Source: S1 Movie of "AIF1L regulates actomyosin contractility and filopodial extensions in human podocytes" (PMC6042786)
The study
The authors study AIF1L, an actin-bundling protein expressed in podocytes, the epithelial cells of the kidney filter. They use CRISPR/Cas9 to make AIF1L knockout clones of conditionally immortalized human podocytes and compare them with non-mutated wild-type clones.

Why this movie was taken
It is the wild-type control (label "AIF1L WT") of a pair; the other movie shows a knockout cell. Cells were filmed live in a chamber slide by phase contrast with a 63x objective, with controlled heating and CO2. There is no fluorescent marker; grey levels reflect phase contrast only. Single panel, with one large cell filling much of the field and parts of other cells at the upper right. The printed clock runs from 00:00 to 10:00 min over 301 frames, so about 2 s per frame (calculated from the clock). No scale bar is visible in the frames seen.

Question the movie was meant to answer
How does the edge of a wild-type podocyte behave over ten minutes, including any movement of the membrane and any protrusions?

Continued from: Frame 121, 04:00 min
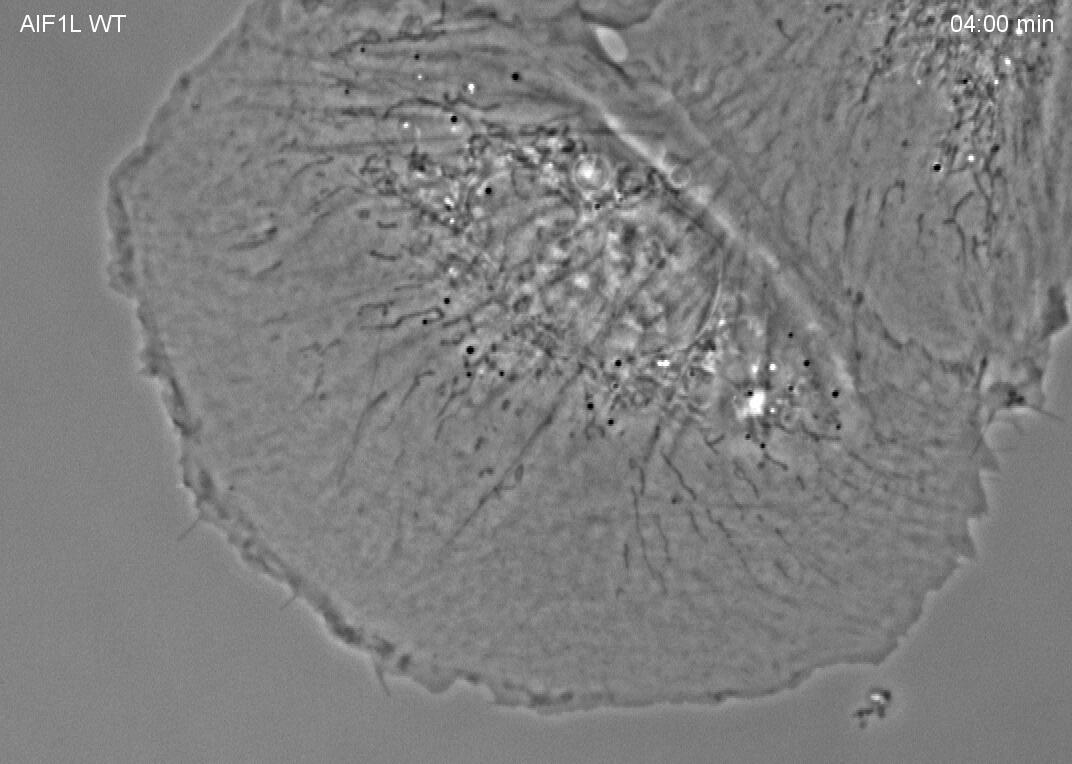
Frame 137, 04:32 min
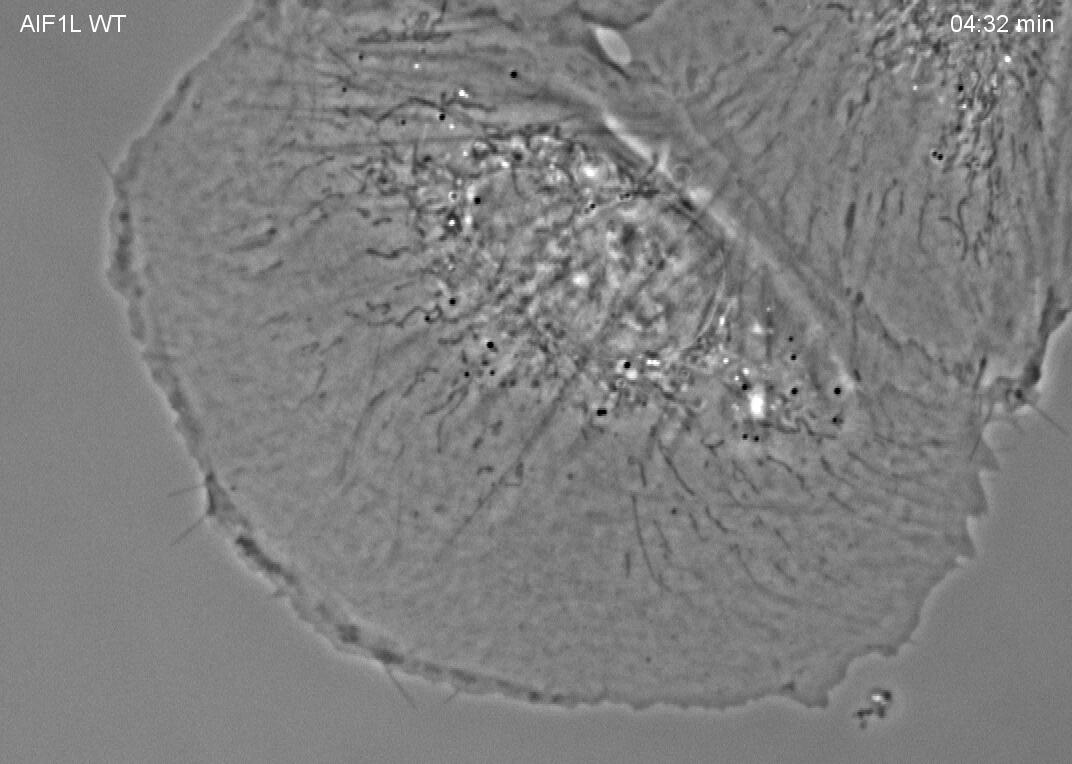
The podocyte moves its protrusion to the bottom corner nearest the lower neighbour junction, while its outer flank mostly withdraws. At that corner, membrane fills in and then spreads along the bottom edge into a pointed lobe over previously bare substrate. A dense fold remains behind it, probably an older ruffle behind fresh actin assembly.

On the outer flank, the step and rounded folds smooth away and the rim evens out. Around the long spike, the margin draws in and condenses into a dense triangle, leaving that spike and a new one beside it exposed. Their tips nonetheless lie slightly farther out, so growth and retraction probably both contribute. Of the two recent spikes farther down, the upper one nearly disappears, while the lower one lengthens and tilts along the edge, favouring a filopodium.

Inside, one dense granule sits still, then jumps toward the nucleus within about six seconds, and two others come together and remain paired. Such stop-and-go movement suggests motor-driven transport. Sharper fibres near the contact ridge may only reflect focus.

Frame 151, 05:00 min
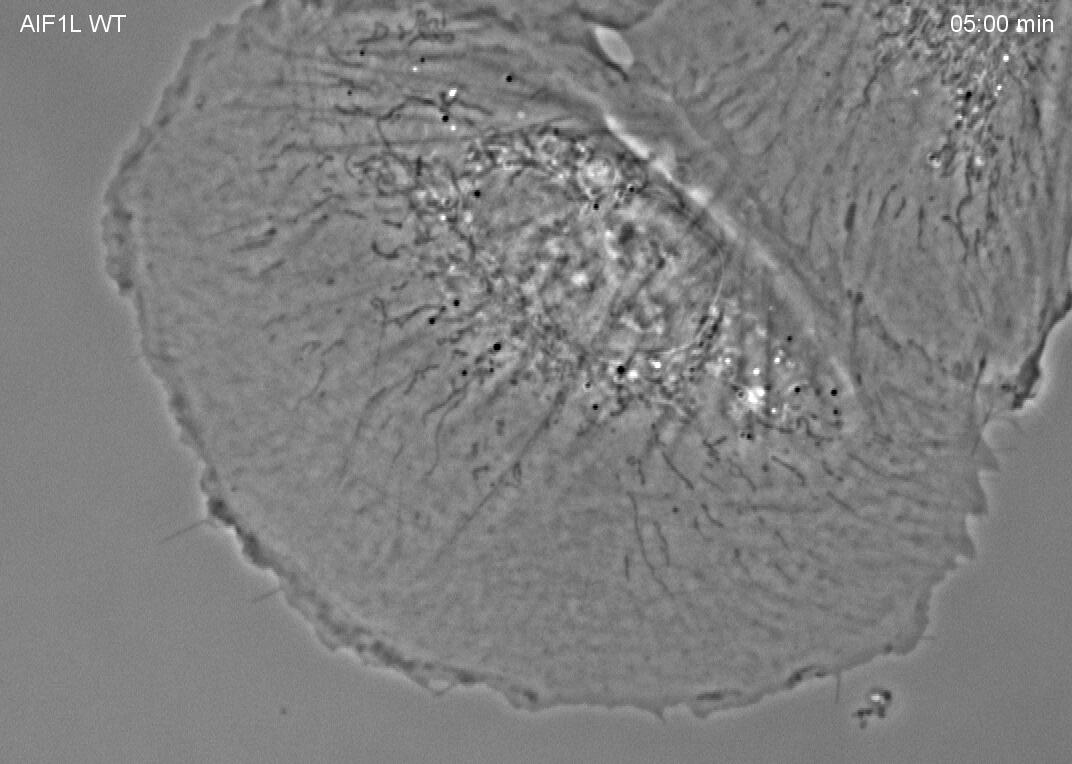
The podocyte gives up its newest protrusion at the bottom corner. The pointed lobe draws back within about fifteen seconds, leaving a smoother, sloping margin. A thin spike emerges on its junction side as it withdraws and is left standing close to where the lobe's tip had been, which favours a retraction fibre still stuck to the substrate, although a new filopodium could look similar. The lobe probably failed to build lasting adhesions.

Protrusion reappears elsewhere. As the first lobe shrinks, a second pointed lobe rises farther along the bottom toward the outer flank, peaks near 04:44 to 04:50 and then folds. The corner nearer the lower neighbour junction fills outward, and the upper outer flank regains a pale lip. Along the flank, one of the paired spikes vanishes while its lower partner persists, and another thin spike appears farther down. The earlier bottom spike also disappears, as membrane reshapes around its base.

Inside, a closely paired set of granules comes apart abruptly, within about six seconds of 04:34, so those two had only been touching and had not fused. The clearer ring near the contact ridge may only reflect focus.

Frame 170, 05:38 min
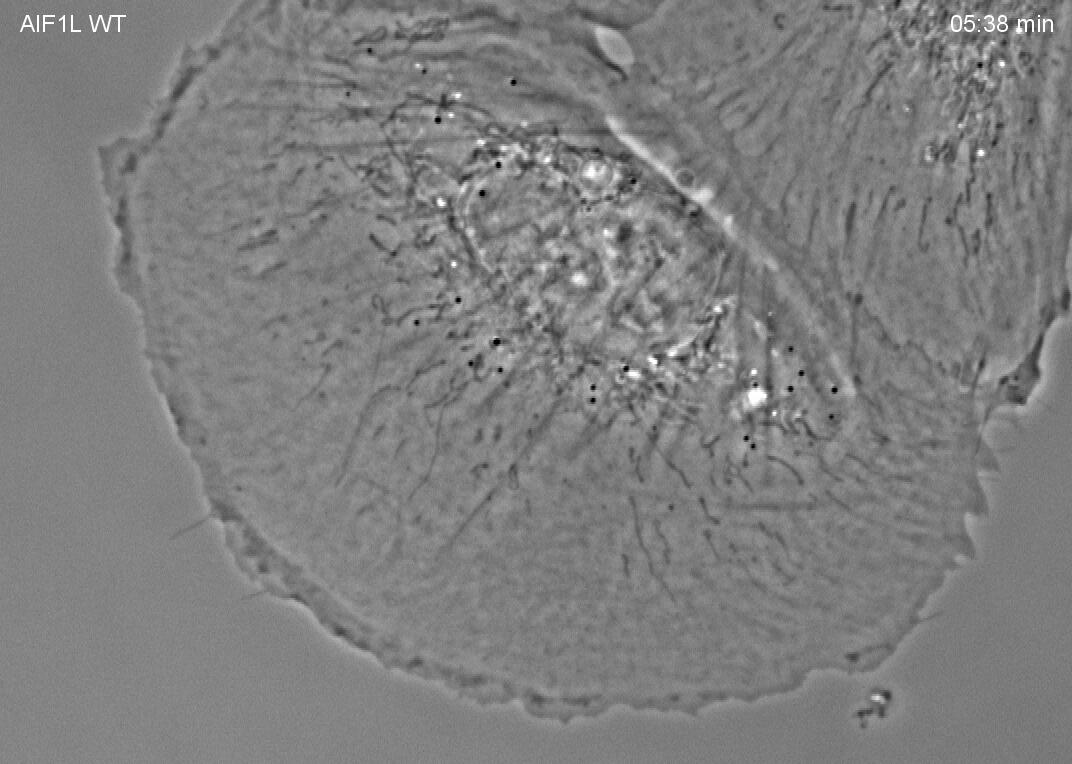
The podocyte pushes out again at its upper outer corner. The pale lip there extends upward during the second half of the interval and becomes an angular point beyond the dense rim, probably a lamellipodium driven by new actin assembly. Below the long flank spike, membrane spreads outward too: the dense triangle at its base loosens into a broader rim that fills the hollow toward the lower spike. Both spikes persist but look shorter, so advancing membrane has probably covered part of their bases.

Near the lower neighbour junction, the corner straightens on its junction side while a small lobe advances along the bottom, with a dense fold behind it. Protrusion thus shifts sideways. A thin spike stands out where the margin drew back, possibly a retraction fibre. The bottom spike thought to be a retraction fibre vanishes within about six seconds, so any attachment was brief.

Granules still shuffle around the stationary nucleus. Its clearer rim, and a small ring at the contact ridge, may reflect focus.

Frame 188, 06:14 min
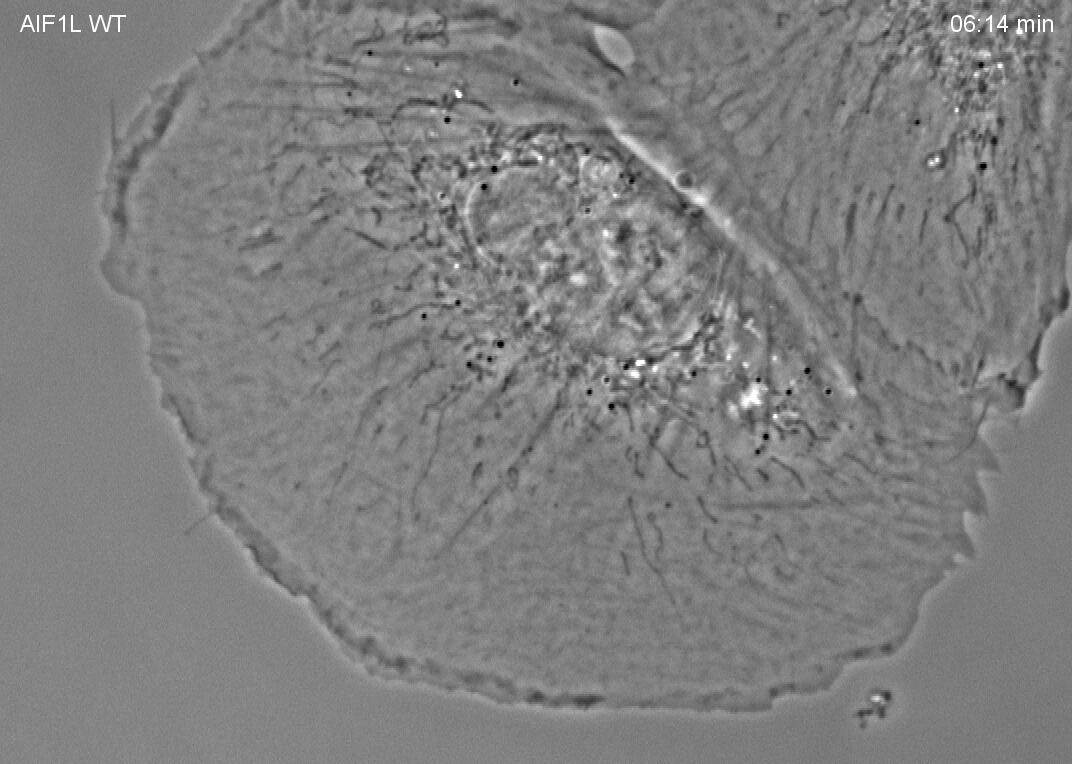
The podocyte folds up most of its recent protrusions and restarts them at neighbouring sites. At the upper outer corner, the angular lip stretches upward and narrows as membrane beside it draws in, leaving a thin spike next to a broad, dense ruffle. Because its tip lies beyond the earlier point, growth probably contributed along with retraction. Late in the interval, a rounded pale bulge pushes out just below, probably a new lamellipodium.

Lower on the flank, the broadened rim contracts and evens out; the lower spike disappears and the long one becomes shorter and fainter. It is thus not a permanent anchor.

The bottom edge smooths, except for a small pointed step that travels steadily toward the lower neighbour junction, with membrane filling out ahead. It moves in the same direction as the pointed tip of the first half-minute and opposite to the lobe seen around 04:00, so edge travel here has no fixed direction. A spreading zone of actin assembly could explain both. The spike beyond it is lost.

Below the stationary nucleus, two paired granules separate within about twelve seconds, so they too were not fused. The clearer nuclear rim may be focus.

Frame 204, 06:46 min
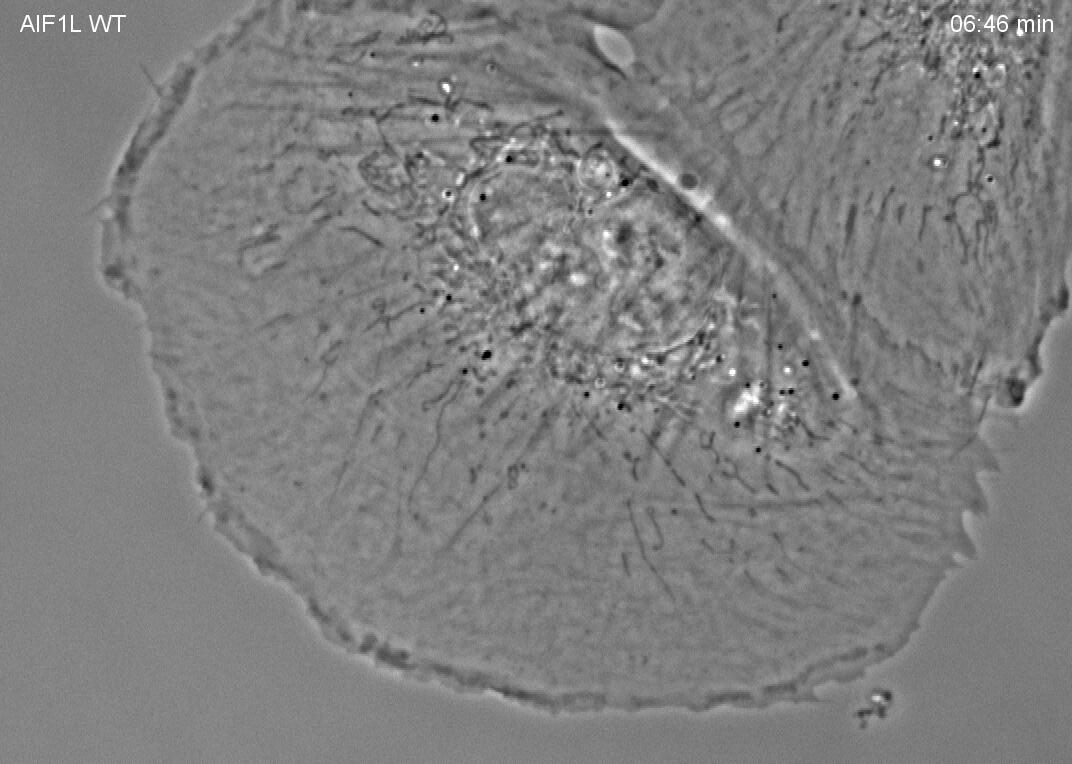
The podocyte folds its recent outer-flank protrusions back into ruffles, while advancing slightly beside the lower neighbour junction. At the upper outer corner, pale membrane fills the gap beside the thin spike midway through the interval, and that spike bends down and merges into a smoother, dense rim. A second, shorter spike grows out farther up from about 06:20, while the first is still standing, so it is a separate process and not the old one carried along. Below it, the rounded bulge becomes dense and folded, as expected if that lamellipodium failed to adhere. The long flank spike shrinks to a short, faint stub, so its earlier hold on the substrate was temporary.

Along the bottom, the travelling step continues toward the junction and ends as a thin, pointed process. Membrane behind its tip draws in, so retraction probably helped expose it.

Beside the stationary nucleus, two granules meet within about ten seconds and mostly stay together. Since earlier pairs separated, this may be close contact rather than fusion.

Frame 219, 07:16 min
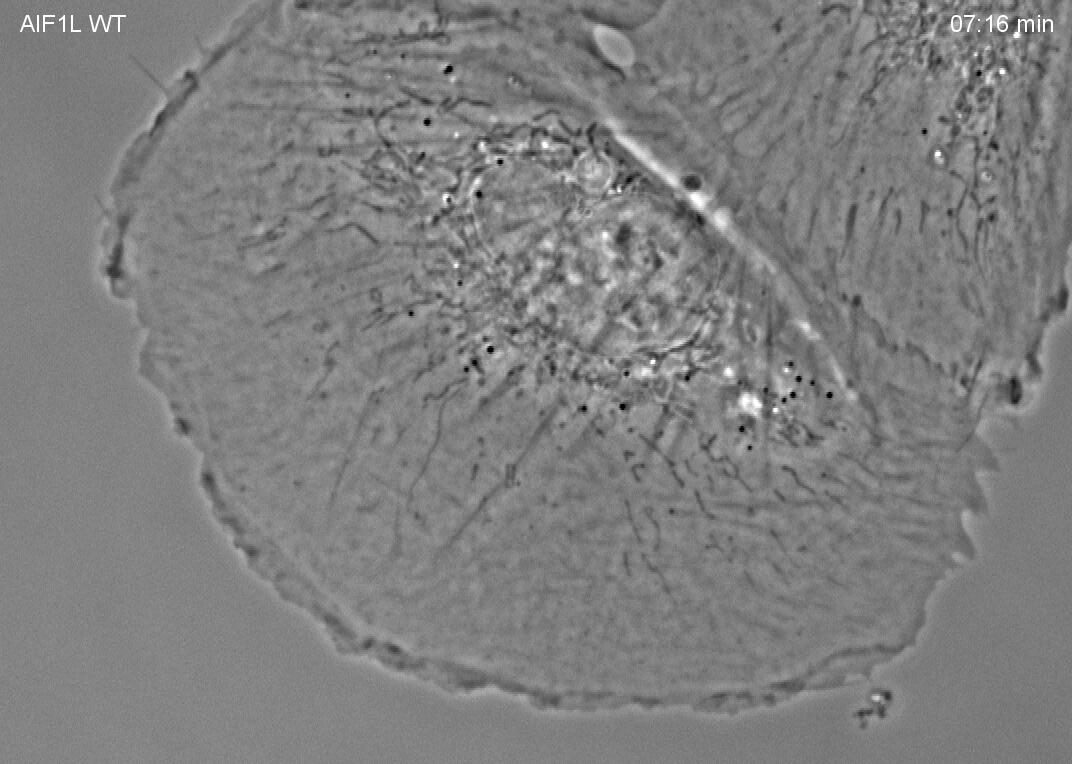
The podocyte shifts protrusion to two other stretches of edge while its footprint holds. At the bottom, membrane fills outward beside the lower neighbour junction, leaving a dense fold behind. It closes in on the thin process left by the travelling step, until only a small gap separates that process from the margin at the end. The process is thus being taken in by advancing membrane, not withdrawn. On the mid-outer flank, a pale lip bulges slightly beyond the old rim, probably from new actin assembly, while the rounded bulge above it condenses further into a dense fold, as expected of a ruffle. The stub of the long flank spike is lost by about 07:06.

At the upper corner, the tilted spike lengthens. Its tip moves farther out as the rim at its base flattens and draws in slightly, so filopodial growth and exposure by retraction probably both contribute.

Inside, the two granules that met earlier part, touch again and part once more, confirming contact without fusion. The nucleus stays put, so the cell is still remodelling locally rather than migrating.

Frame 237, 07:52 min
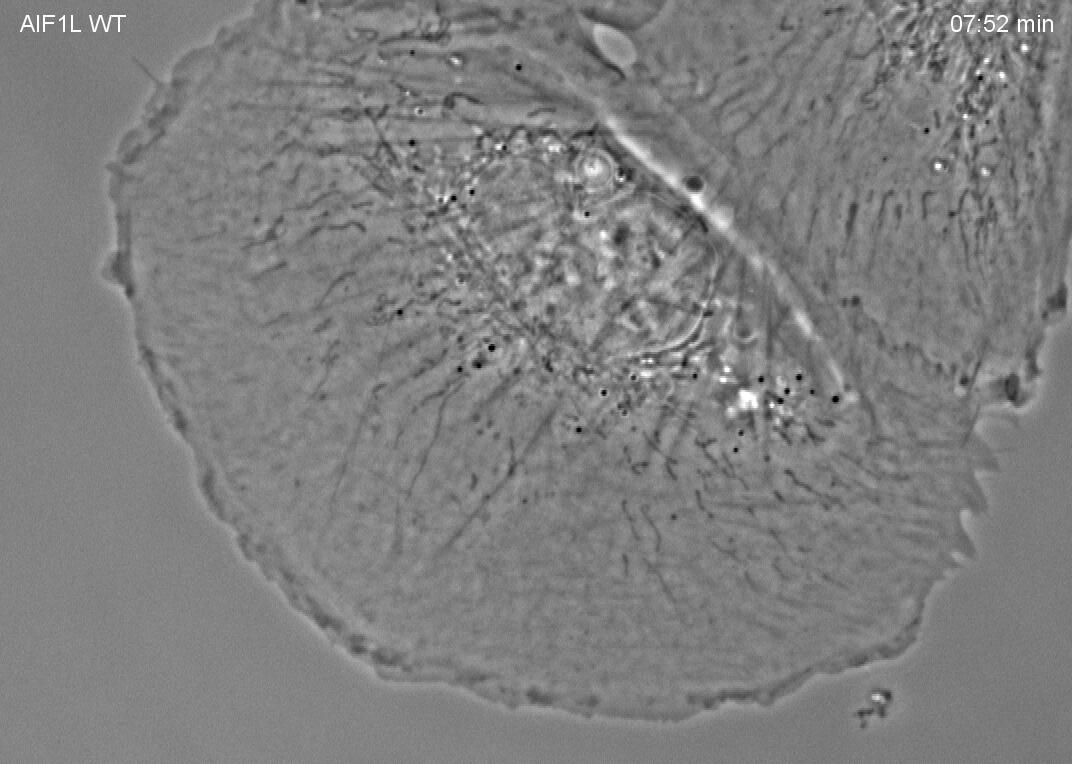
The podocyte restarts protrusion at its upper outer corner and along the bottom, while edges that had just advanced fold back. At the upper corner, the dense rim becomes a broader, paler band that spreads outward around the base of the tilted spike. The spike's tip stays at about the same place, so its shorter exposed length is probably due to advancing membrane covering its base rather than withdrawal. Just below, the margin pushes into an angular point by about 07:34, then blunts and folds, probably another lamellipodium that lacked firm adhesion. The dense fold lower down persists as a small, triangular bump.

Along the bottom, thin membrane bulges slightly beyond the old rim. Near the lower neighbour junction, the gap behind the thin process closes by about 07:24, so that process becomes part of the margin. A fine spike then bridges from the margin to a particle on the substrate until about 07:48, perhaps a filopodium holding it. That lip and the one on the mid-flank afterwards give way to dense rim, fitting the same switch from lamellipodium to ruffle.

Two granules below the stationary nucleus move apart at different angles, so their motion is individual rather than bulk flow. The sharper line across the nuclear region and the vesicle rings may only reflect focus.

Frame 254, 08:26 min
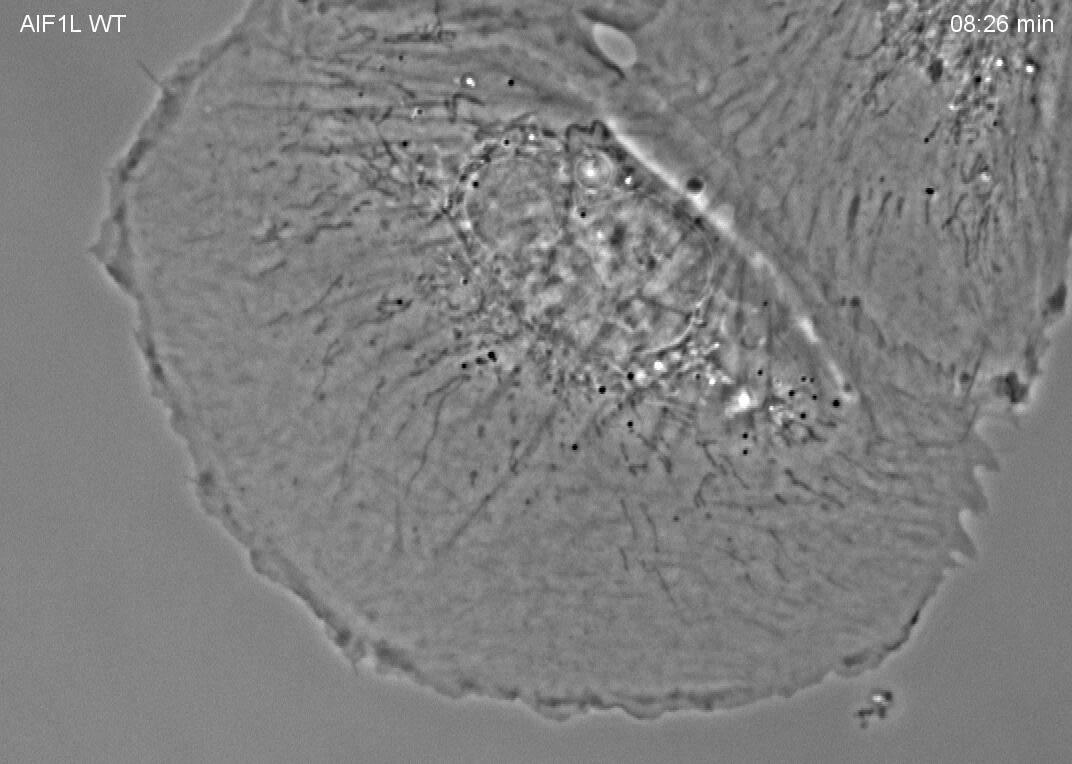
The podocyte converts one of its folded ruffles back into a protrusion while other recent advances fold up. On the outer flank, the small dense bump broadens by about 08:08 and is drawn out into a pointed triangle by the end, with paler membrane filling in above it. Probably actin assembly has restarted at its base, so a ruffle need not be an end state.

At the upper corner, the pale band condenses into a smoother, dense rim and the angular point below blunts. The tilted spike persists but looks fainter.

Along the bottom, small lips and folds replace the even bulge, and a tiny pointed step appears toward the outer flank by 08:14. Beside the lower neighbour junction the corner draws in slightly, leaving a thin dark rim. The scalloped tips nearby hold, consistent with lasting adhesions, but the notches between them are now much deeper than at the start, so the membrane there has been drawn in slowly.

Three granules below the nucleus close into a row while others go separate ways, again favouring individual transport. The nuclear region shows two rounded outlines, so it could be one folded nucleus or two overlapping nuclei; focus limits the choice.

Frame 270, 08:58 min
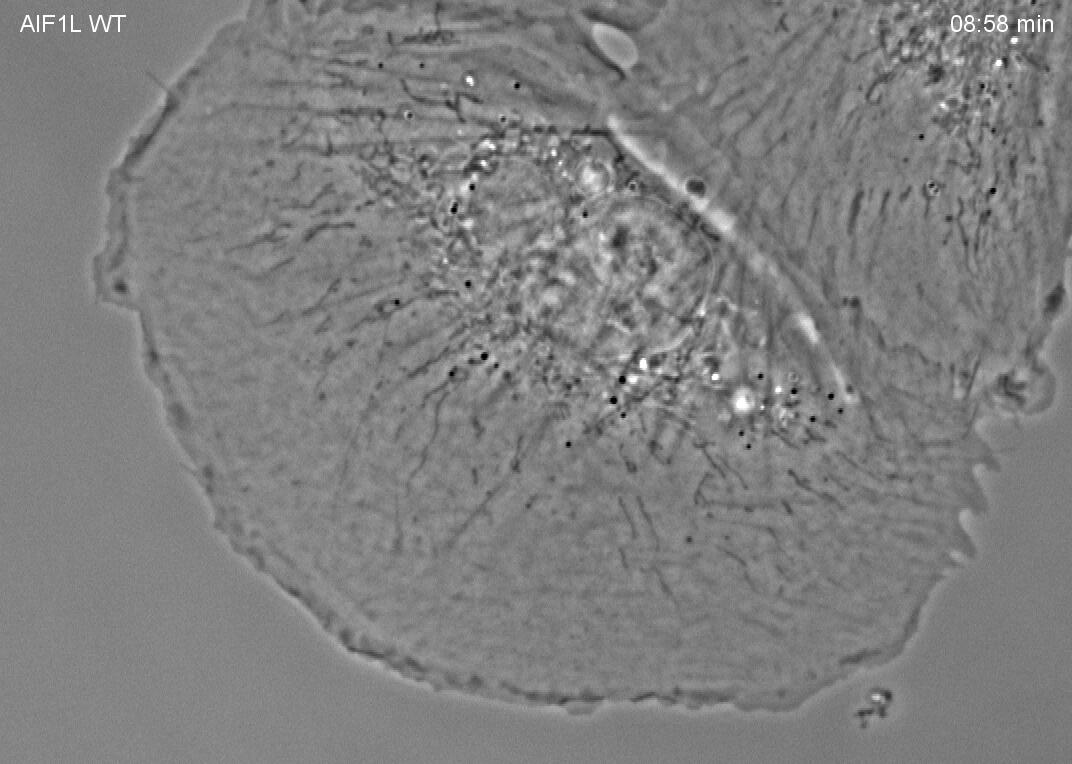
The podocyte spreads its outer-flank protrusion sideways instead of farther out. The pointed triangle blunts within about ten seconds. Thin membrane then fills in below it, leaving a broad, squared lobe with an abrupt lower step and a dense spot inside, probably the remnant of the older ruffle. The active zone of actin assembly has probably shifted along the margin, as at the bottom edge earlier.

The small pointed step on the bottom edge smooths away, while the edge nearer the lower neighbour junction fills outward into an angular corner. The tilted upper spike persists but shortens slightly.

The neighbouring cell is active too: a dense clump at its free margin opens into a rounded, pale lobe in the last several seconds. This could be a ruffle unfolding or a bleb; its origin is unclear.

Inside, a kinked thread at the upper contact straightens, possibly a mitochondrion under tension. The three-granule row breaks up while another trio gathers beneath the nucleus, so these clusters are transient.

